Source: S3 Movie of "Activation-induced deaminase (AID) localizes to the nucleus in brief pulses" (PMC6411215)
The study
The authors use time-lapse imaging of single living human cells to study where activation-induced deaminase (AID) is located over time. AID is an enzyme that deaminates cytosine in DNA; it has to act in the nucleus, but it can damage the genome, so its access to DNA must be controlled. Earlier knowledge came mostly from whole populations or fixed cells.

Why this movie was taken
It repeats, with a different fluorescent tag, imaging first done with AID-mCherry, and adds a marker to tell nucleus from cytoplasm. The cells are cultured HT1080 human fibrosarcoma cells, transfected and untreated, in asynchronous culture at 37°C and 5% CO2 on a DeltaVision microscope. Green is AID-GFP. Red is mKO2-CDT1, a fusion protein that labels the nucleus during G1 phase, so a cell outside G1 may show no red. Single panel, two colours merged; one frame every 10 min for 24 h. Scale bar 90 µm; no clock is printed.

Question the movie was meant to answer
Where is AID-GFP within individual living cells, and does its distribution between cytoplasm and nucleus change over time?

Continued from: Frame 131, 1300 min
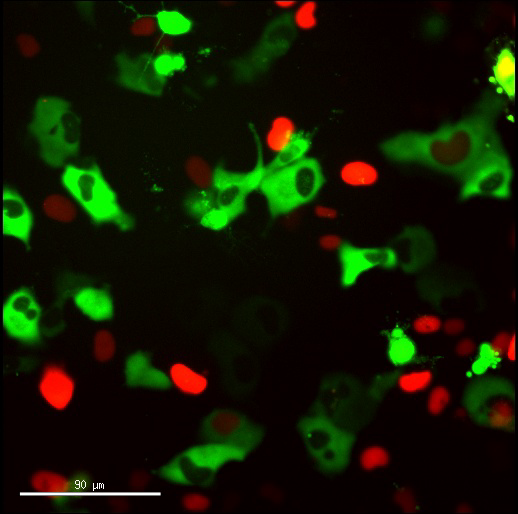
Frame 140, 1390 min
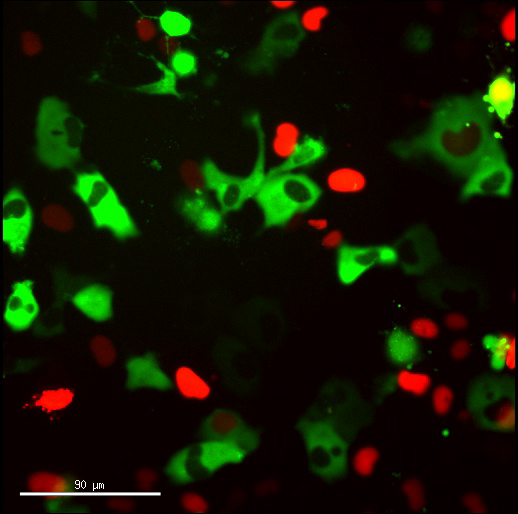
Brief AID-GFP visits continue. The lower neighbour of the kidney-shaped nucleus fills within one frame at 1330 min, is half cleared at 1340 and dark by 1350, about 150 min after its previous pulse. The upper member of the dim pair near the bottom fills at 1340-1360, its nucleus returns at 1370-1380, and it begins to brighten again at 1390. Neither rounds nor divides. The kidney-shaped nucleus keeps AID out while its cell pulls in the long left lobe, so the neighbours remain unsynchronised.

The granular upper cluster cell fluctuates: its nucleus is near cytoplasmic level at 1320-1330, darker at 1340 and brighter again at 1350-1380. Repeated partial entry is possible, but changing shape and overlying cytoplasm make it uncertain. The cell with two round nuclei at the left edge contracts and blebs by 1380-1390, yet both nuclei stay dark, so its barrier and transport probably still work under this stress.

The left member of the top pair withdraws into a spiky body between 1320 and 1390. A strongly CDT1-positive cell at the lower left, without visible AID-GFP, also contracts and sheds fragments by 1360-1390; stress here therefore need not involve visible AID. One of the two small CDT1 nuclei below the cluster crumples, perhaps pyknotic. The compact ball at the lower right dims steadily, probably leaking AID-GFP.

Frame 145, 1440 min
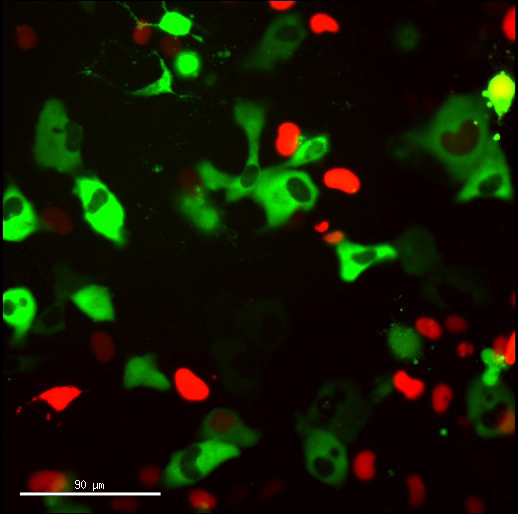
The dim cell beside the small bright angular cell, right of centre, begins another nuclear visit of AID-GFP. It excludes AID through 1430 min but is almost uniform at 1440. This is its fifth visible episode, about three and a half hours after the one at 1210-1230; earlier intervals were nearly three hours, then two to three. The cell neither rounds nor divides, and its bright neighbour keeps AID out; the movie ends before clearance could be seen. The upper member of the dim pair near the bottom is partly filled at 1400-1410 and dark again by 1420-1430, the last of a long series of visits.

The left-edge cell with two round nuclei withdraws its blebs by 1410-1420 and extends a tail by 1440, with both nuclei dark throughout, so its blebbing was reversible cortical activity. In the cluster, the narrow cell broadens its upper process and its nucleus moves into the narrow neck, yet still excludes AID. The kidney-shaped nucleus and its neighbour do too. The CDT1-positive cell at the lower left respreads into a smoother, tapered body and may survive.

Across 24 h, cytoplasmic AID is the usual state, interrupted by reversible nuclear visits that recur in some cells, from about every half hour to many hours apart.

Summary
AID must enter the nucleus to reach DNA. Other work shows import, CRM1-dependent export, cytoplasmic retention and nuclear degradation that is slowest in G1 (PMC4565580). Here most cells kept AID-GFP in the cytoplasm, but many admitted it briefly and cleared it again without dividing. The kidney-shaped nucleus filled at about 20-50, 100-120 and 240-300 min, reaching twice its cytoplasmic level, then kept AID out for roughly 19 h. Its lower neighbour pulsed at 10-20, 100-110, 1180 and 1330 min. The large central cell pulsed at 430, 540 and 850-890 min. A weakly expressing cell right of centre pulsed at about 760, 930, 1095, 1220 and 1440 min, and the upper cell of a dim pair near the bottom about a dozen times after 760 min. Entry took one or two frames and clearing 10-30 min. In several CDT1-positive cells, CDT1 leaked into the cytoplasm as AID entered and was soon nuclear again. One cell divided at 430-440 min, and another probably at 330; in the first, both daughters excluded AID by 460. Several cells died.

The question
AID-GFP is mainly cytoplasmic in most cells, but its distribution changes within single living cells, reversibly and repeatedly. The movie answers this clearly. The best evidence is 230-310 min, when the kidney-shaped nucleus fills and empties; 840-910 min, when nuclear AID exceeds the cytoplasm and is then cleared; and the dim cells, which cycle beside sharply excluding neighbours. Other cells exclude AID for hours, and a few show no dark nucleus for long periods. It answers only partly how often pulses occur, since 10 min sampling misses short visits and saturation or rounding hides nuclei. Mechanism is not established. Escape of CDT1 points to a breach of the nuclear barrier, at least in some cells, with import or binding needed to concentrate AID and export to clear it. Patchy CDT1 leaves cell-cycle dependence open. The tag and overexpression could alter transport.

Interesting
1. CDT1 leaves the nucleus as AID enters. In the upper right-edge cell at 120 min, nuclear CDT1 fell by about a third and cytoplasmic CDT1 rose several-fold, then recovered within 10 min; smaller leaks marked pulses in the kidney-shaped nucleus and the large lower-right cell, and two cells of a companion AID-GFP, mKO2-CDT1 movie. Transient nuclear-envelope rupture, known in HT1080 cells (PMC8657813), would explain this; a collapse of transport is the rival. I am confident of the leak, less of its cause. Test: image AID with an inert nuclear marker and an envelope-repair marker at 1 min intervals, with leptomycin B blocking CRM1.

2. Pulse frequency differs strongly between cells and over time: about every 30-60 min at times in one dim cell, every two to three and a half hours in another, never in some. The kidney-shaped nucleus pulsed three times, then stopped. A weak envelope, cell-cycle position or transport capacity could set the rate. The pattern is clear, the cause is not. Four right-side cells pulsed within 20 min around 110 min, so a local trigger is possible. Test: compare rates with lamin level, confinement and a full cell-cycle reporter.

3. The two daughters in the central cluster restored exclusion within about 20-30 min of division. Mitosis may thus give AID another, transport-independent access to chromosomes. This rests on one clear division, with a second cut by the frame edge. Test: image many divisions at 1 min intervals, with and without CRM1 inhibition during mitotic exit.

